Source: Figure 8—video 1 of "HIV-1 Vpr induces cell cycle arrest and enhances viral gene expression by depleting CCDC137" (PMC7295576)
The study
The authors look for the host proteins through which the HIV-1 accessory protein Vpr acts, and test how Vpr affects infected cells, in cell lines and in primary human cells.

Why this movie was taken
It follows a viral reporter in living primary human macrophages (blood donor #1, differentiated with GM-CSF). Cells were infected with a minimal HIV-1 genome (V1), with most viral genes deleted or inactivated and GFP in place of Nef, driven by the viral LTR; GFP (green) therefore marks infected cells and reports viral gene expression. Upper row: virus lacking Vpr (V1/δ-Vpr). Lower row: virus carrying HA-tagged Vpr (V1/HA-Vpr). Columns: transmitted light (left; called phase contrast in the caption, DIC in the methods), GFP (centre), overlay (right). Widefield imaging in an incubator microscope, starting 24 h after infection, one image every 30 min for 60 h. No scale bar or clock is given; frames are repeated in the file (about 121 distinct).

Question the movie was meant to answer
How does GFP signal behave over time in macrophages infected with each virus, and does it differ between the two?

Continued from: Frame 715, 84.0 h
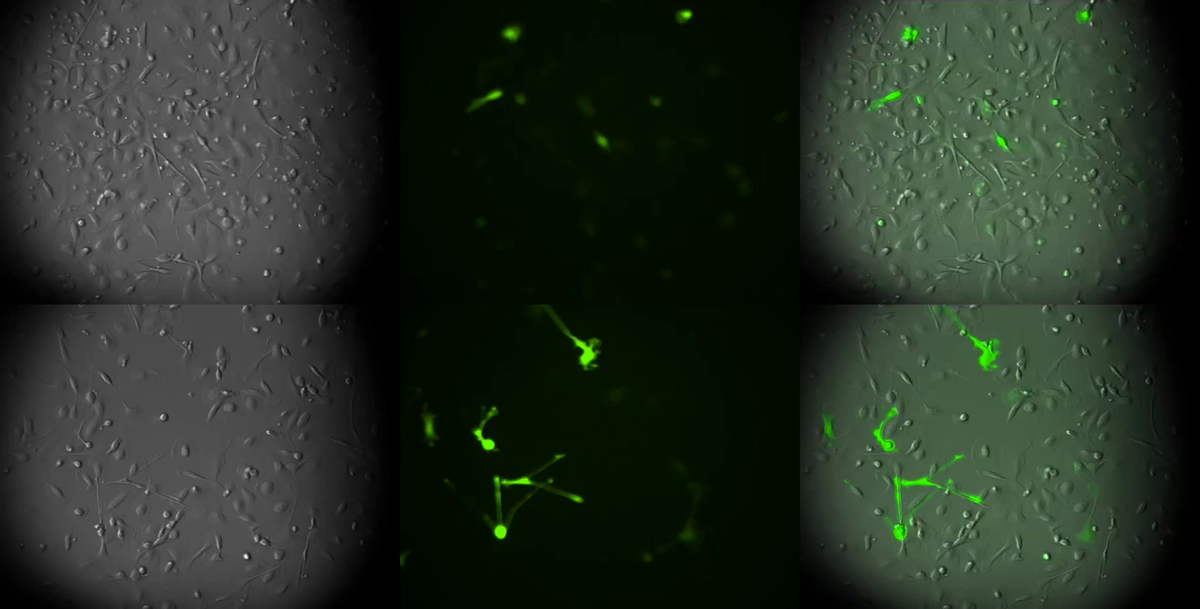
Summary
HIV-1 proviruses in these macrophages turn on at different times and reach very different outputs. GFP appears once the host polymerase transcribes from the LTR. At 24 h, a few Vpr cells already express it, while the culture without Vpr is almost dark. Two early Vpr cells gain roughly four- to five-fold by about 32 h. Accumulation then continues: total GFP with Vpr roughly triples between 40 and 75 h, partly through cells entering but also within clustered cells that stay in view. Without Vpr, cells rise above background from about 26.5 h, and one followed from 27 to 81 h gains about twenty-fold, to moderate or high brightness. The strongest cells reach the display limit, which hides further gain.

Most short-term change comes from motility. Strong Vpr expressers stretch, reverse polarity and move their bodies along thin processes (50.6–84 h), probably through Rac-driven protrusion, adhesion and myosin contraction; one climbs along another's process (66–68 h). These shape changes and overlaps alter apparent brightness. Without Vpr, bright cells enter near 44.5 h, 65 h and 81 h, and cells there also crawl and reverse. Cells crossing the field's edges repeatedly change the counts in both cultures.

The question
Largely yes. GFP rises gradually in both cultures and persists to 84 h, without clear silencing. It is earlier and stronger with Vpr: positive cells are almost only there at 24.0 h, and total GFP stays several-fold higher, about three-fold at 84.0 h, although this field holds fewer macrophages. Bright cells at 53.1, 66.0 and 84.0 h show that Vpr is not essential. The second donor's movie agrees: both cultures brighten, but by 78 h about 25 cells are very bright with Vpr and none without. With one field per virus and donor, few positive cells here and edge traffic, the movie cannot separate more infection from higher output per provirus, or show how Vpr acts.

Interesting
1. Macrophages move their bodies between process tips that often stay put, reversing direction repeatedly. Adhesions may compete while myosin builds tension. I am confident of the movement, not the mechanism. Test with labelled paxillin and actin, and myosin or Rac inhibitors, comparing GFP-negative cells to see whether infection matters.

2. Expressers range from persistently dim to very bright in both cultures, and several climb for tens of hours. Integration site, provirus number or cell state could set the rate, with Vpr shifting the share that becomes bright; Vpr also relieves silencing of unintegrated viral DNA in other work [PMC8118623]. The variation is clear; its cause is not. Test by sorting dim and bright cells, then measuring provirus copies, integration sites and LTR RNA, with an integrase inhibitor.

3. One Vpr macrophage bright at 24 h survives about 59 h, then loses its GFP near 83 h and leaves a fading ghost, probably lysis; the roaming Vpr cell stays motile and bright to the end. Strong expression with Vpr is therefore not rapidly lethal, but late death may occur. Confidence is moderate: it is one cell at the field's edge. Test with tiled imaging, death dyes and a DCAF1-binding Vpr mutant.

